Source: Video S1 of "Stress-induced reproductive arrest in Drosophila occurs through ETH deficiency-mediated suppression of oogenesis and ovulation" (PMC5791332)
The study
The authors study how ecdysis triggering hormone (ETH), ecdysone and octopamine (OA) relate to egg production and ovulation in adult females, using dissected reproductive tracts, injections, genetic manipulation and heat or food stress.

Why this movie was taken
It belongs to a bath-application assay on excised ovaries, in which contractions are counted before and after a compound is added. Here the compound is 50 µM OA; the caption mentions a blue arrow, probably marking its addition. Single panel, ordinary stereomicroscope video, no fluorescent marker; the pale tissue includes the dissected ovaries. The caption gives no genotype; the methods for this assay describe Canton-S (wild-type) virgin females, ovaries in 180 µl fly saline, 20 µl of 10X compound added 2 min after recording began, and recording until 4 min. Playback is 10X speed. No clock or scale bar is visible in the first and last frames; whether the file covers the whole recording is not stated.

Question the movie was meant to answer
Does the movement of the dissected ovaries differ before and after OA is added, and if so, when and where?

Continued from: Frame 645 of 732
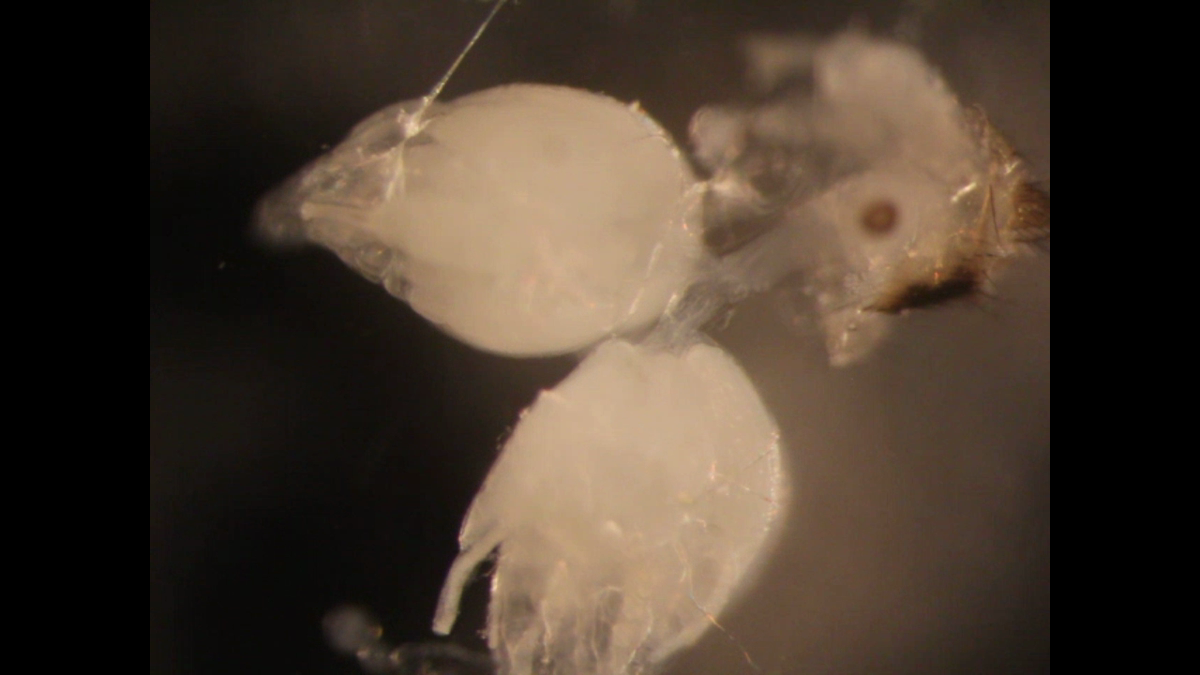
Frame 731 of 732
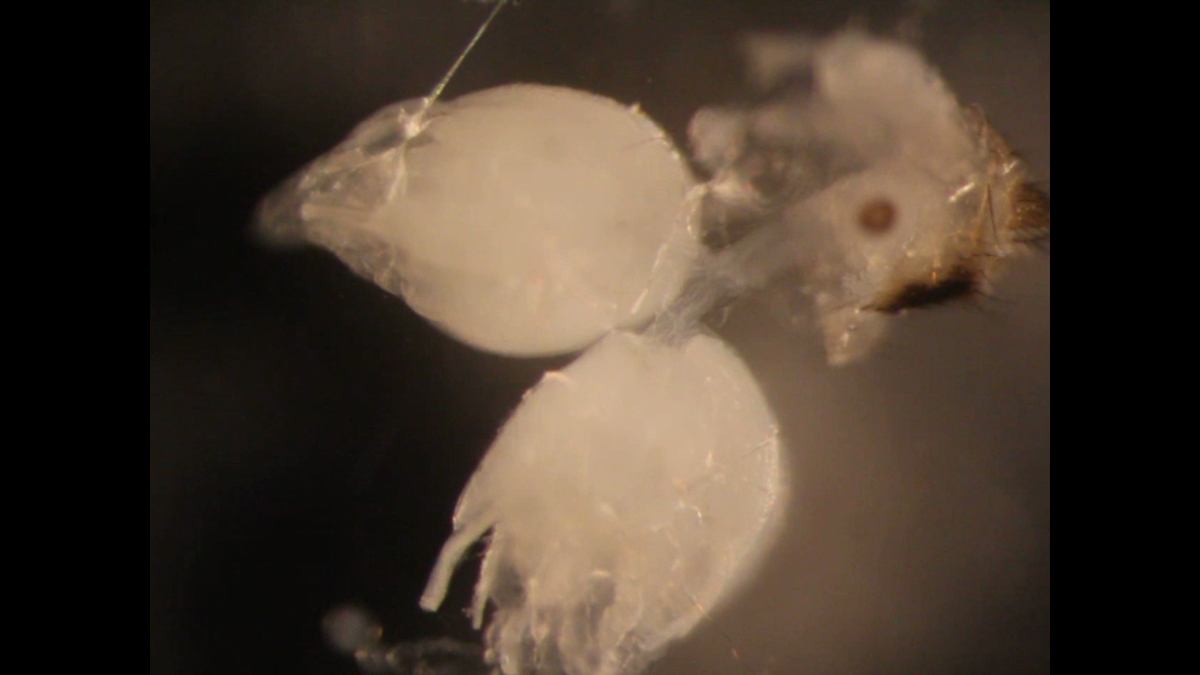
The splayed ovary rests for about 22 seconds, if the file spans the full 4 minutes, and then starts a third bout. During the rest it eases slightly away from the junction. Then weak and strong twitches mix: a small pull, a large one about 115 seconds after the probable octopamine addition, another small one, a moderately large one, and a further large pull as the file ends. Each of the earlier pulls is largely released in under a second; only the last has no recorded recovery, because recording stops. Between twitches the ovary again stays a little closer to the junction.

The tapered ovary makes no matching squeeze, but it is not inert: its anterior margin bulges and sinks back repeatedly during the rest, at intervals of a few seconds, out of step with the splayed ovary. That fits ovarioles contracting independently. The spermatheca shifts little.

Overall, an almost motionless baseline gives way to local ovariole activity in the tapered ovary and three bouts of strong twitches in the splayed one. That supports octopamine raising contractility, although isolated tracts also burst spontaneously (PMC1526757) and this is one preparation without a vehicle control. No egg is evident in the oviduct.

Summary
Each ovary is a bundle of ovarioles inside a net-like muscular sheath, with a thinner muscle sheath around each ovariole. Octopamine normally comes from neurons; here it reaches the isolated muscle directly. Times assume the file spans the full 4 minutes evenly.

For about 2 minutes (frames 1–363) the ovaries were almost motionless apart from slow settling, mostly at the outlet, and a few faint nudges (near frames 149 and 255) less than a tenth the size of the later pulls. The octopamine label faded in from about 1 min 47 s (frame 325), and the pipette probably delivered the drug at about 2 min (frame 365). From about 6 seconds later (frame 383), short stretches of the tapered ovary's anterior margin bulged and sank back irregularly, and that end widened by about 15% by frame 523. The splayed ovary then twitched strongly in three bouts: about 2 min 36 s to 3 min 1 s (frames 477–551), 3 min 28 s to 3 min 31 s (frames 635–643), and from 3 min 54 s to the end (frames 713–731). No egg was evident in the oviduct.

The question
Yes, movement differs clearly before and after addition. Before it, no transient exceeded about 0.5% of the splayed ovary's visible length. Afterward there were at least 15 large pulls, mostly 4–6% of that length, plus weaker ones. The first came about 37 seconds after the pipette. Pulls came as close as 1.3 seconds apart and were largely released within about 0.7 second; only the last, at frame 731, has no recorded recovery. Movement is greatest in the splayed ovary's body and exposed ovarioles, and smaller at its base, where shortening is concentrated. The tapered ovary is only nudged by these pulls but shows its own small anterior contractions.

Every second frame was compared, so counts are minimums. Frames 365–375 are mainly blur and refocusing and should not be counted. Untreated isolated tracts also contract in spontaneous bouts, and there octopamine raised the size but not the frequency of sheath contractions (PMC1526757). In this paper's ETH movie, the oviduct and uterine region twitch slightly early on, before ETH is added. One preparation without a saline-addition control therefore supports, but cannot prove, that octopamine caused the change.

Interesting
1. Large pulls occur only in the splayed ovary. An opened sheath might free it to move or speed drug entry, or its muscle may simply have burst first. The asymmetry is certain; its cause is a guess. Paired intact and deliberately opened ovaries, with calcium imaging in the sheath muscle, would test this.

2. Two activities start at different times: local bulging of ovarioles within about 6 seconds, and whole-ovary twitches only after about 37 seconds. Independent ovariole and peritoneal-sheath muscles with separate rhythms could explain this, or different drug access. The order is clear, but the mechanism is not. Dye-tracked perfusion, dose series, saline controls and octopamine-receptor mutants would separate these.

3. The tapered ovary's anterior end widens soon after addition and stays wide, while the splayed ovary's ovarioles fan apart (frames 375–523). Sheath relaxation, ovarioles pushing outward or rolling are all possible; the widening is clear, but confidence in any cause is low. Side-view imaging with a muscle calcium reporter, against saline addition, would help.

